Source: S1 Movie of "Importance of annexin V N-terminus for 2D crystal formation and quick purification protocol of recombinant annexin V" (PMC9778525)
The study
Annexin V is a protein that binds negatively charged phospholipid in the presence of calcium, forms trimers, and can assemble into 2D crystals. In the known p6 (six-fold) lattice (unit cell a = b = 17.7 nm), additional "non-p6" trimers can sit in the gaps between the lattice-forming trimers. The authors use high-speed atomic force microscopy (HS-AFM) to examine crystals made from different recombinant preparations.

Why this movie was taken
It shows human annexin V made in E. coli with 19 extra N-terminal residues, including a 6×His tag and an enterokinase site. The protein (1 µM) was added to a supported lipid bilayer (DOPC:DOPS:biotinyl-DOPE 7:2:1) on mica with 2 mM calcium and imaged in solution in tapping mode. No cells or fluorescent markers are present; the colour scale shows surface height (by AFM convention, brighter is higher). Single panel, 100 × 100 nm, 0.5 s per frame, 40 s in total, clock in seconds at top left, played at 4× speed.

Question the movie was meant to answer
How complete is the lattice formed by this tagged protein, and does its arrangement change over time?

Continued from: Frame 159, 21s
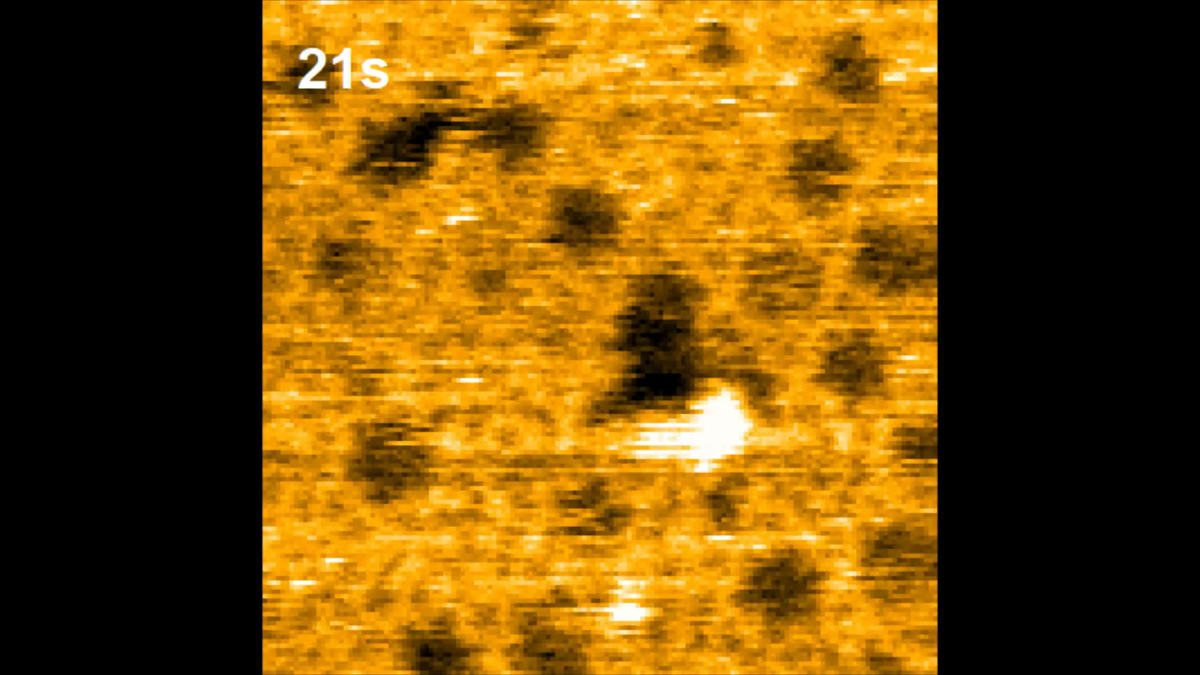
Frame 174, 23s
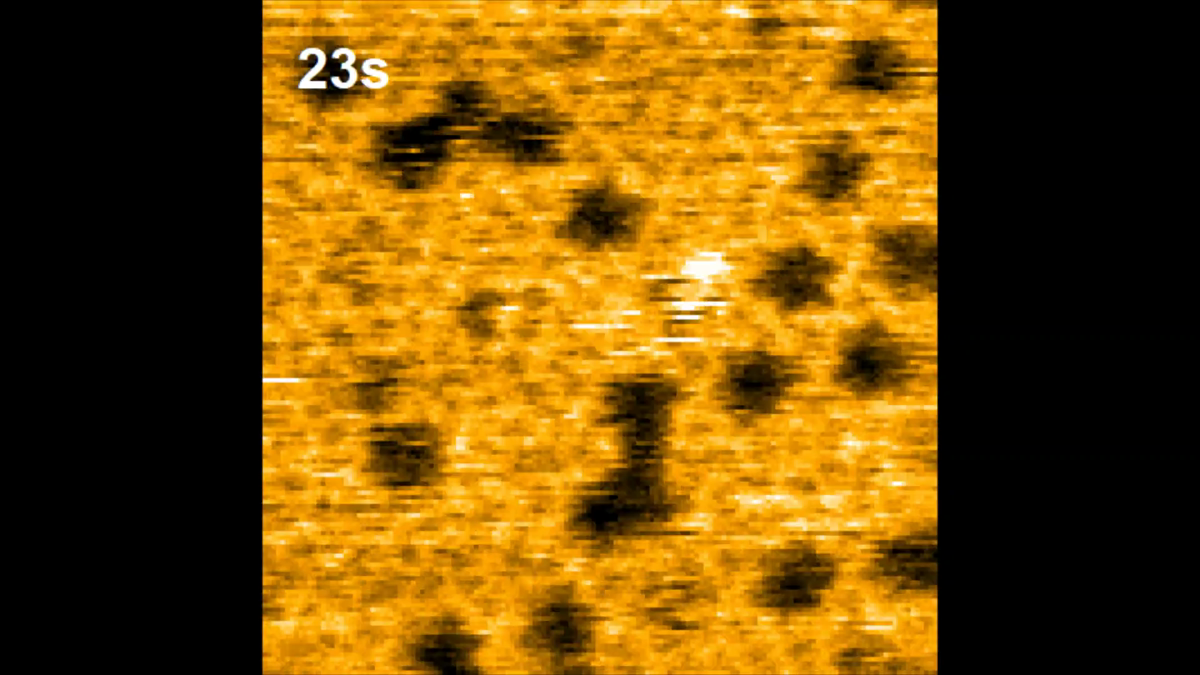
The tagged annexin lattice widens its central defect, then moves it about one repeat downward. The void spreads toward the right by 21.5s, and raised protein covers part of it at 22s. By 22.5s it links several six-fold sites, so probably more than one lattice trimer is missing or mobile; streaks crossing it suggest loose protein moving during the scan. By 23s its upper part has filled beside a small raised patch and the right-hand site is a separate pit, while the void now joins the next two sites below, about 17 nm apart. The raised protein may be feeding trimers into the hole, or the tip may be pushing it.

At upper left, the arched void gains a clear middle lobe about 10 nm from both ends, just where a missing lattice trimer should lie. Once the slow drift of the field is allowed for, this is the same lattice position that stood vacant from 6s to 16s, so that spot may be a lasting weak point.

The right-of-centre pit reopens, so its occupant was short-lived or was partly covering protein. A site at the right edge has drifted to the border of the scan, so its occupancy can no longer be judged. Weaker pits at 22s reflect reduced image contrast.

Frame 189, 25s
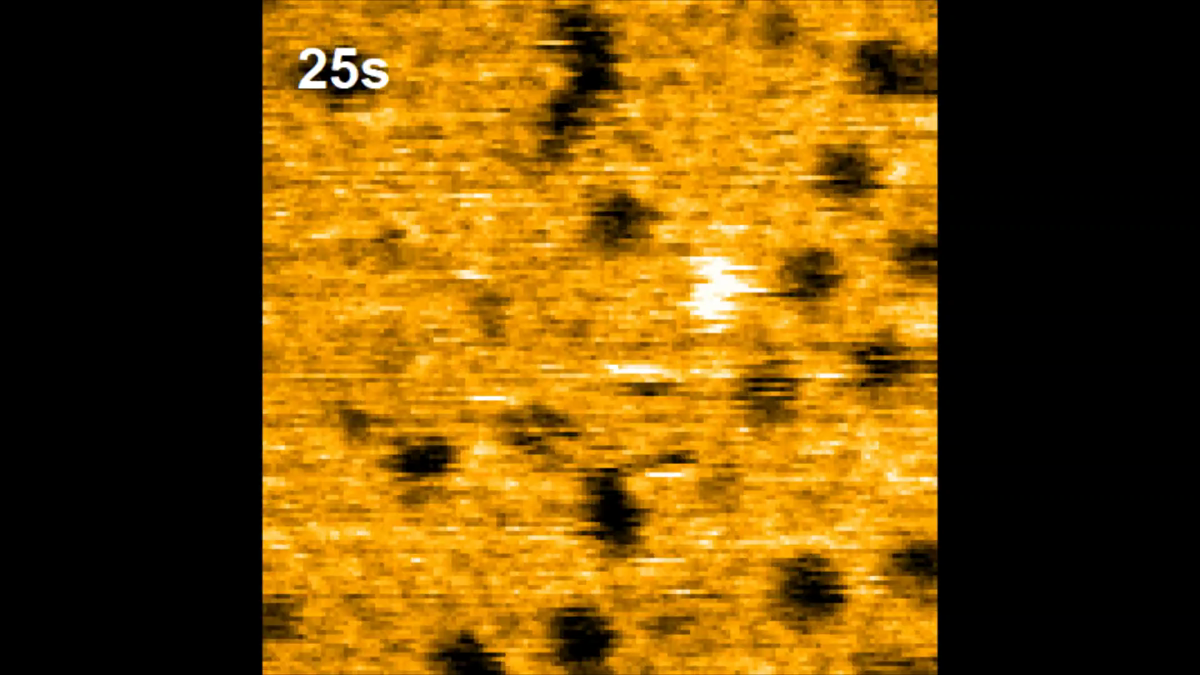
The tagged annexin lattice nearly closes its two large voids, then opens a fresh one close by within about a second. At upper left, the arched void's middle lobe fills by 23.5s, leaving two pits about 17 nm apart by 24s, so the missing lattice trimer there was probably replaced. At 24.5s streaks cross this region and a new pit appears about 11 nm from the right-hand pit, near one lattice-trimer spacing. By 25s a void about 20 nm long runs through it to the top, while the left-hand six-fold site has filled. That site lies over 25 nm from the middle of the new void, so one slip cannot explain both; a chain of slips or separate exchange is needed.

The central void broadens at 23.5s, then mostly refills by 24s, leaving its lowest site as a separate pit. Its upper end becomes a bent gap at 24.5s that shrinks to a slit under raised streaks by 25s, so loose protein is probably still moving there. The raised patch jitters several nanometres nearby and could supply trimers, but no transfer is resolved.

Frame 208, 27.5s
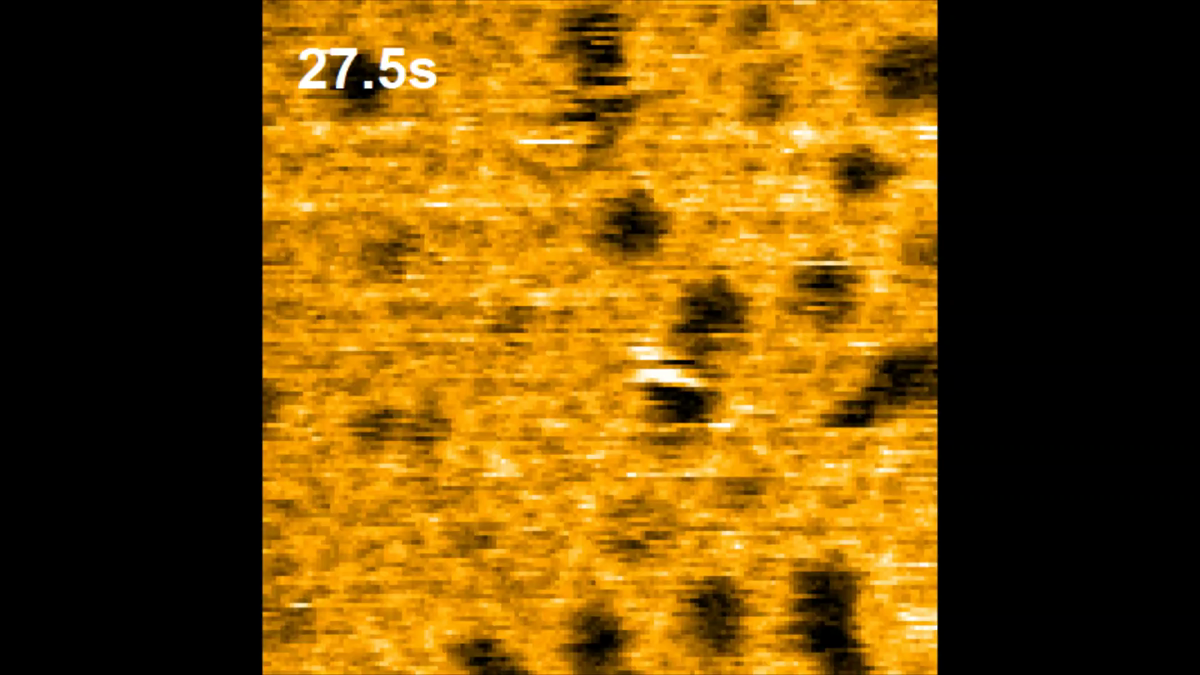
The tagged annexin lattice passes a missing-trimer defect from site to site beside the raised protein. At 25.5s a three-armed void joins three six-fold sites at right, the expected signature of one lost lattice trimer between them. By 26s two of these sites are separate again, while the third links leftward to the central site and the area the raised patch had occupied. The patch reappears about 18 nm away over the central site by 26.5s, then shrinks to streaks above an open pit by 27.5s. It is therefore mobile, though whether it supplied trimers or the tip drove both changes is unclear.

By 27.5s the third site has filled and a gap has opened about 10 nm beside it, running toward the right edge, so a lattice trimer probably slid into that site.

The upper void splits at 25.5s, then re-forms by 26.5s. At lower right, an open site lengthens into a gap about 20 nm long from 27s, probably by loss of a lattice trimer beside it. Near the bottom, a non-p6 site empties about 17 nm from its neighbours, while pits below centre and at lower left largely fill, so occupancy turns over without a clear overall gain.

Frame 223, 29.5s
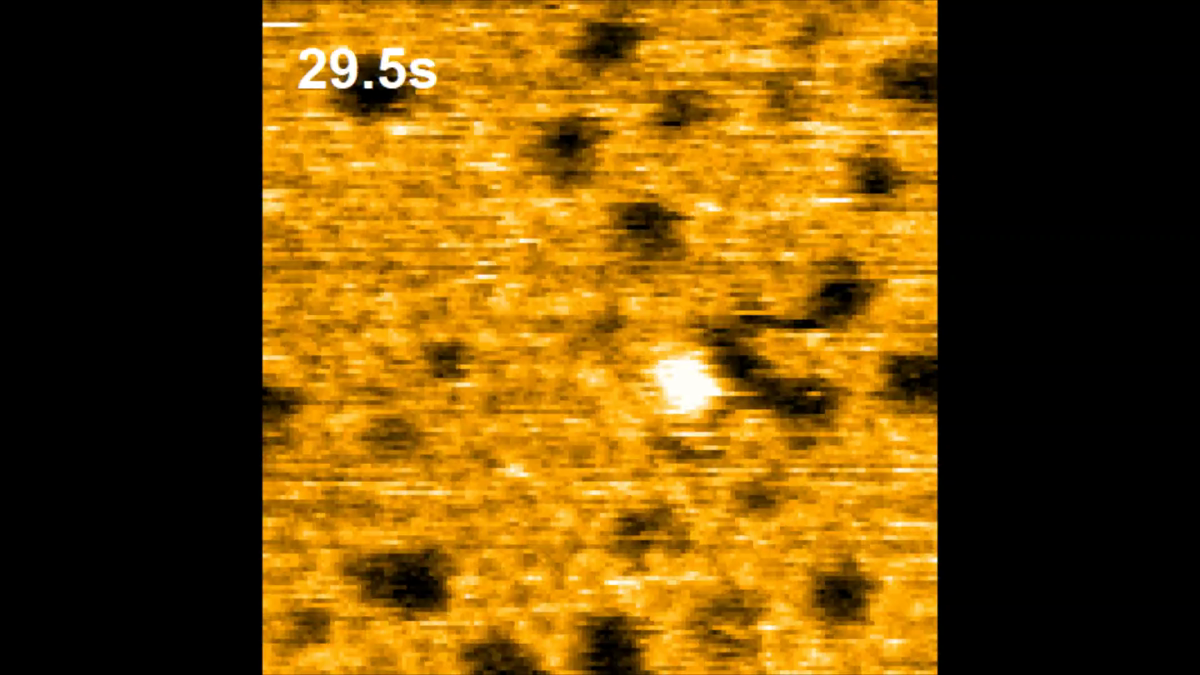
The tagged annexin lattice heals its upper void while the defect beside the raised protein keeps changing partners. By 28s the upper void resolves into three pits 15–18 nm apart that persist to 29.5s, so the missing lattice trimer between them was probably replaced.

To the right of centre, the site that filled by 27.5s reopens by 28s as the gap beside it closes, a second reversal that fits a lattice trimer slipping in and back out. That site now links to the one just above the raised patch, which fills at 28.5s and reopens by 29s, when the two stand apart. At 29.5s a bent gap joins three six-fold sites, but protein remains in the middle, so the trimer there may be displaced or mobile rather than lost.

The raised patch re-forms over the central open pit and stays there, so it may be loosely trapped, though tip influence remains possible. Near the bottom, one non-p6 site mostly fills and looks ring-like at 28.5s, while a void about 15 nm wide opens at lower left by 29.5s.

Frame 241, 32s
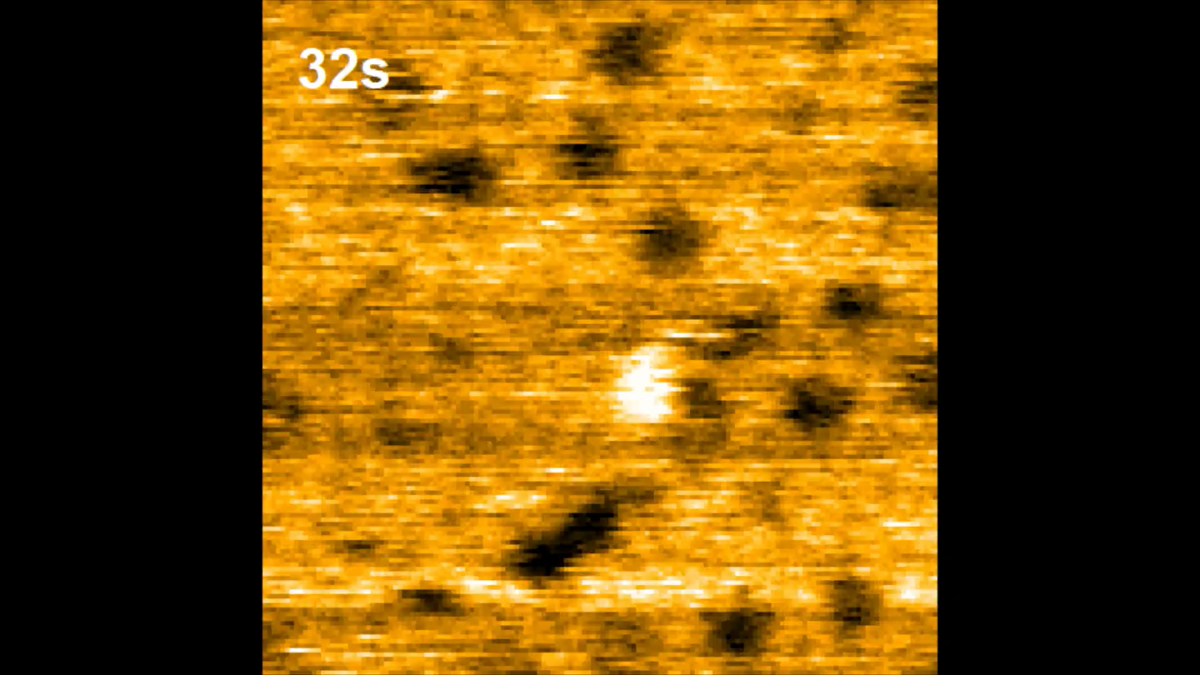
The tagged annexin lattice closes its broadest right-of-centre gap within one scan, then loses protein elsewhere. By 30s the raised patch moves about 14 nm up and left while the bent gap beside it widens into a three-armed void, so the trimer left in its middle was probably displaced or lost. By 30.5s mostly separate pits remain, with the patch shifting back. The patch is not trapped over the central pit, as I suggested: by 32s it sits about 9 nm aside, with that pit partly exposed. A second patch seen only at 31s could be separate protein, or the same patch caught twice as it moved mid-scan.

Near the top, one of the three pits that had surrounded the old void fills by 30–30.5s as the other two join, so the lattice trimer between them probably slid into that six-fold site. By 31s the two are separate again and the third stays filled, so a trimer was probably gained. The pit below blinks out only at 30.5s; it lies about 20 nm away, too far for the same slip. A new pit to the left opens at 31s and persists.

Between 31.5s and 32s, the lower-left void shrinks as a diagonal void about 20 nm long opens nearby, probably a relocated vacancy, though exchange or tip action also fits.

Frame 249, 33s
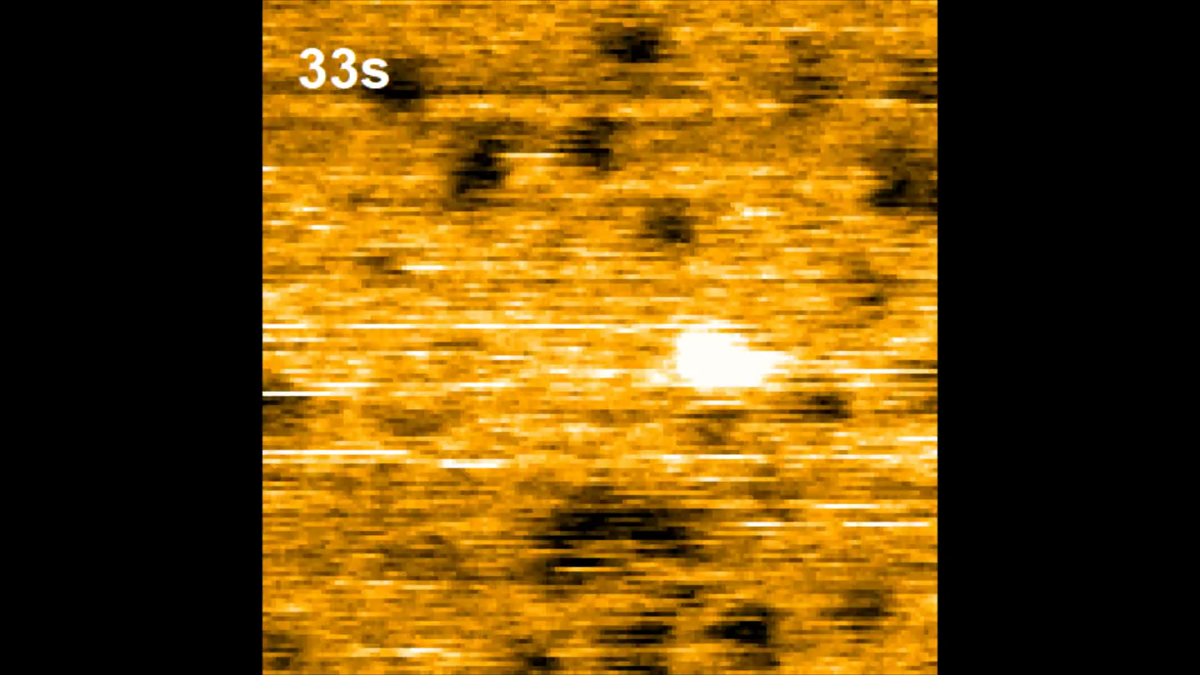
The tagged annexin lattice repairs its diagonal void and then loses protein there again within a second. By 32.5s protein fills the middle of the void, leaving two pits about 19 nm apart, so the missing lattice trimer was probably replaced. By 33s a broader, streaky void over 20 nm long joins these sites. That fits renewed loss or displacement of a lattice trimer between them, with loose protein perhaps moving in the hole during the scan.

The raised patch moves about 11 nm by 32.5s onto the gap that lay beside it. It stays there but broadens to roughly 14 nm by 33s, so it may have gathered more protein, though tip dragging could smear it. It lies some 25 nm from the void, and no transfer between them is seen.

Elsewhere, sites near the bottom edge and at upper left open about 16–17 nm from neighbouring pits, probably as non-p6 trimers leave, while a right-hand site mostly fills. Heavier streaking at 33s makes shallow pits less certain.

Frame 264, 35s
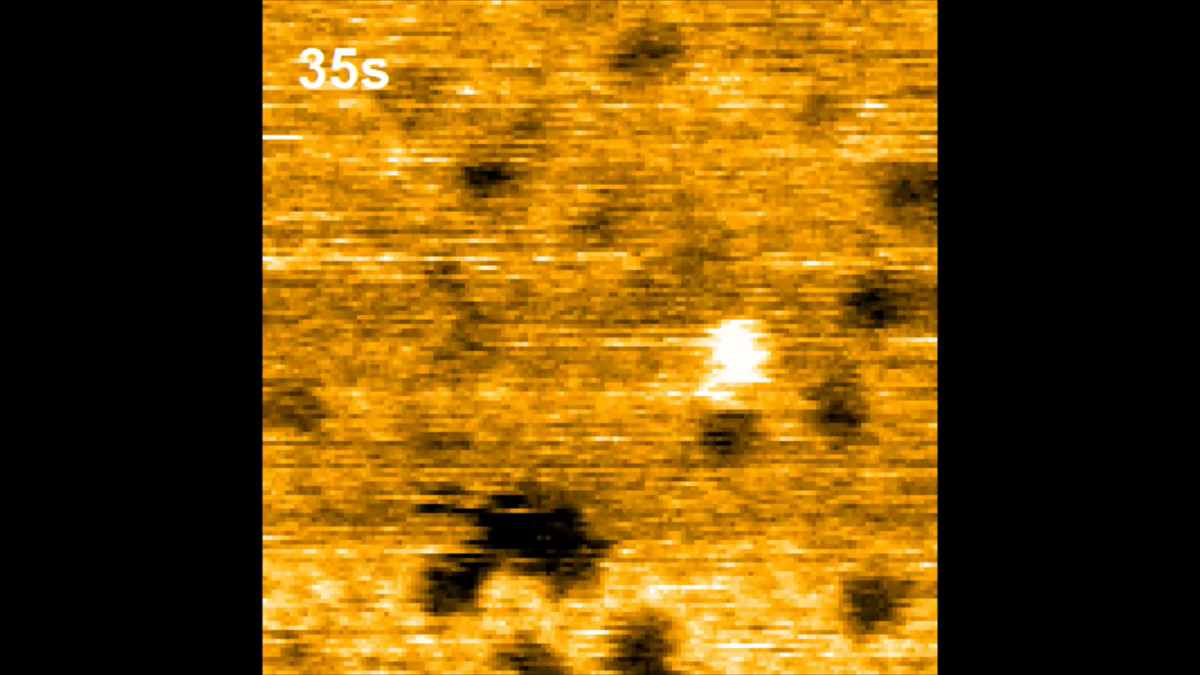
The tagged annexin lattice shifts its lower void sideways and enlarges it, while the upper lattice shows a sliding step and its reversal. The streaky void of 33s becomes a clear arch by 33.5s and a solid oblong by 34s, still joining the same two six-fold sites. By 34.5s the right-hand site has filled as the void spreads left to more than 30 nm long, with a right lobe about 10 nm from that site, so a lattice trimer probably slid into it. By 35s this lobe has filled too, leaving a broad body and one lower lobe, so probably more than one lattice trimer is missing or mobile. Its growth suggests some protein left, perhaps with tip help.

At upper left, a lobe opens about 10 nm from one pit by 33.5s as the neighbouring site fills, as expected if the lattice trimer between them slid into that empty site. With drift allowed for, this is the same lattice position that stood vacant for most of 6s to 23s. The site reopens at 34.5s under streaky contrast; by 35s one pit remains, so both positions were probably refilled.

The pit below these also nearly fills, while a right-hand site clearly empties. The raised patch stays put but narrows and broadens, so its earlier widening was probably smearing, not gathered protein.

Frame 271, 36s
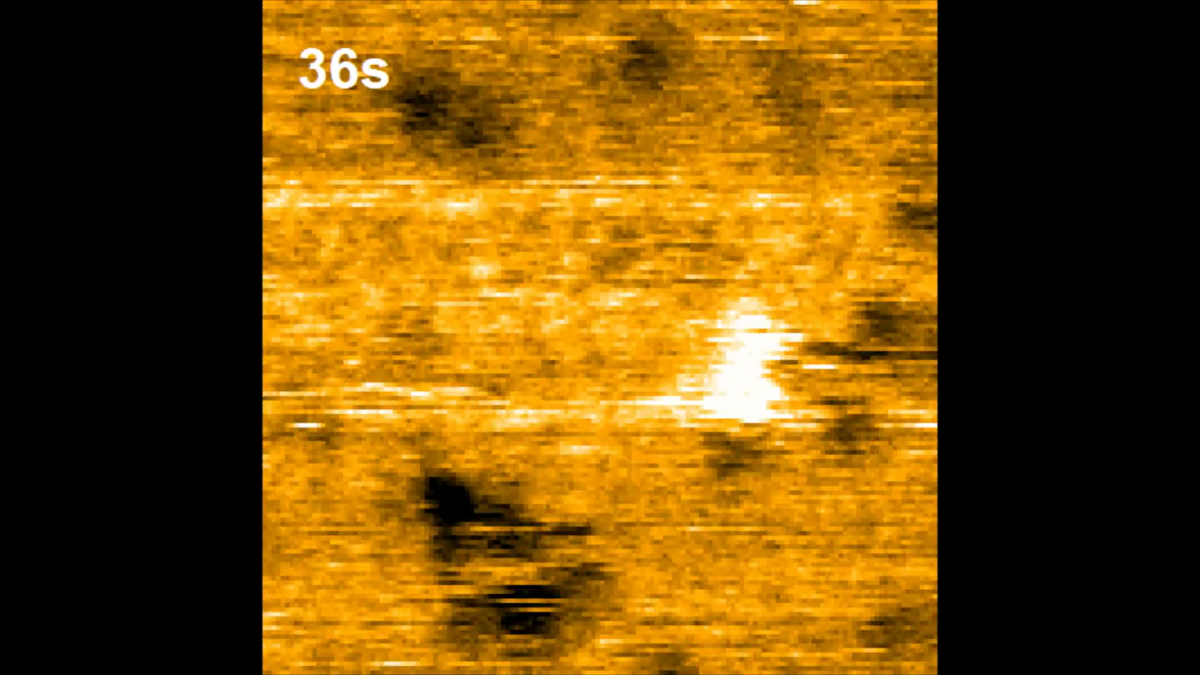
The tagged annexin lattice turns its large lower void without yet repairing it. By 35.5s the body's right side has filled and the void stands upright, nearly 30 nm long and open farther up on the left. At 36s, a bridge of protein crossed by streaks lies between two deep lobes roughly 20 nm apart, but the low region as a whole is no smaller. Lattice trimers have probably moved in from the right while others left, and some are still mobile in the hole, although tip action or exchange with solution could contribute.

At upper left, the lone pit shallows at 35.5s and fills by 36s, while an elongated gap opens toward a six-fold site about 18 nm away. Its near lobe lies about 10 nm from the filled pit, so the lattice trimer between the two sites probably slid in.

The raised patch gains a small neighbour at 35.5s, then appears as one patch nearly 20 nm long. It may have merged with loose protein, or been smeared by motion during the scan. The far-left pit also largely fills, probably with a non-p6 trimer.

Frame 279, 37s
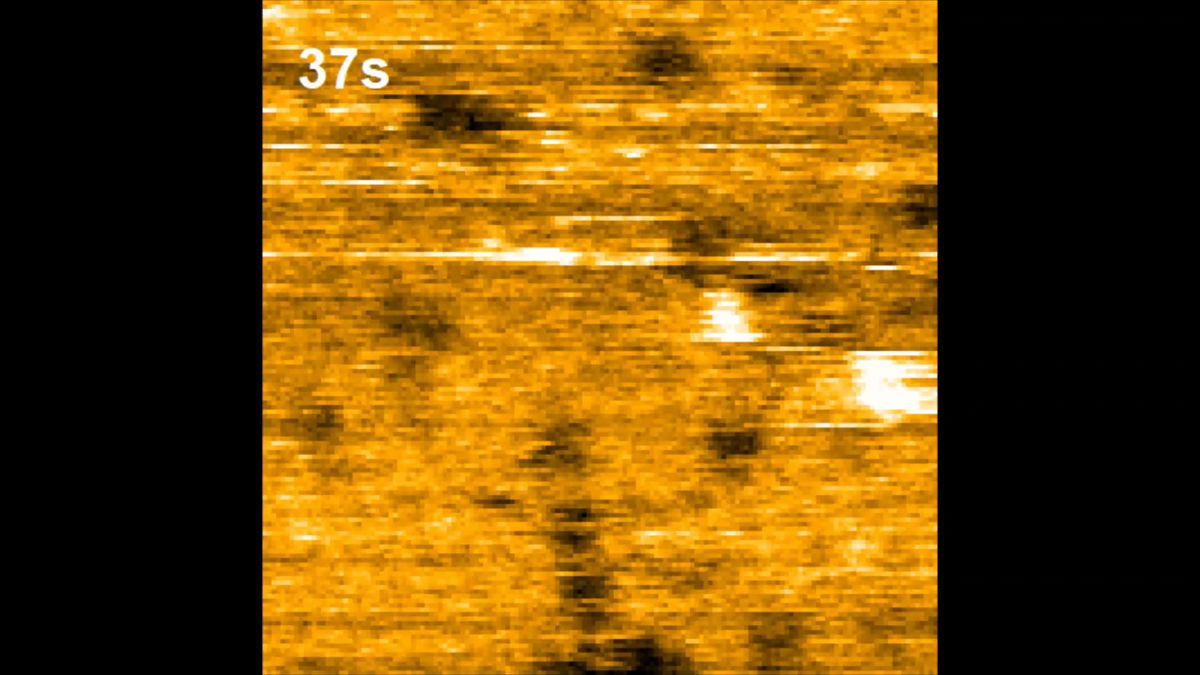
The tagged annexin lattice gathers its lower vacancies into one compact hole, then breaks it up within a single 0.5 s scan. By 36.5s the streaked bridge is gone, the outer lobes have mostly filled, and one deep void nearly 30 nm long and about 20 nm across lies between them, so the bridging protein was probably mobile. By 37s protein occupies most of that hole, leaving a narrow, streak-broken gap at its right side that leads toward a new void at the bottom edge. Lattice trimers probably shifted leftward into the hole, sending vacancies down and partly out of view, though tip action or binding from solution could contribute.

The raised protein moves about 18 nm rightward by 36.5s. At 37s two patches occupy successive scan lines, so one patch moving mid-scan is possible. A gap opens beside the upper one.

At far left a site reopens by 36.5s and stays open, so its occupant, probably a non-p6 trimer, was brief.

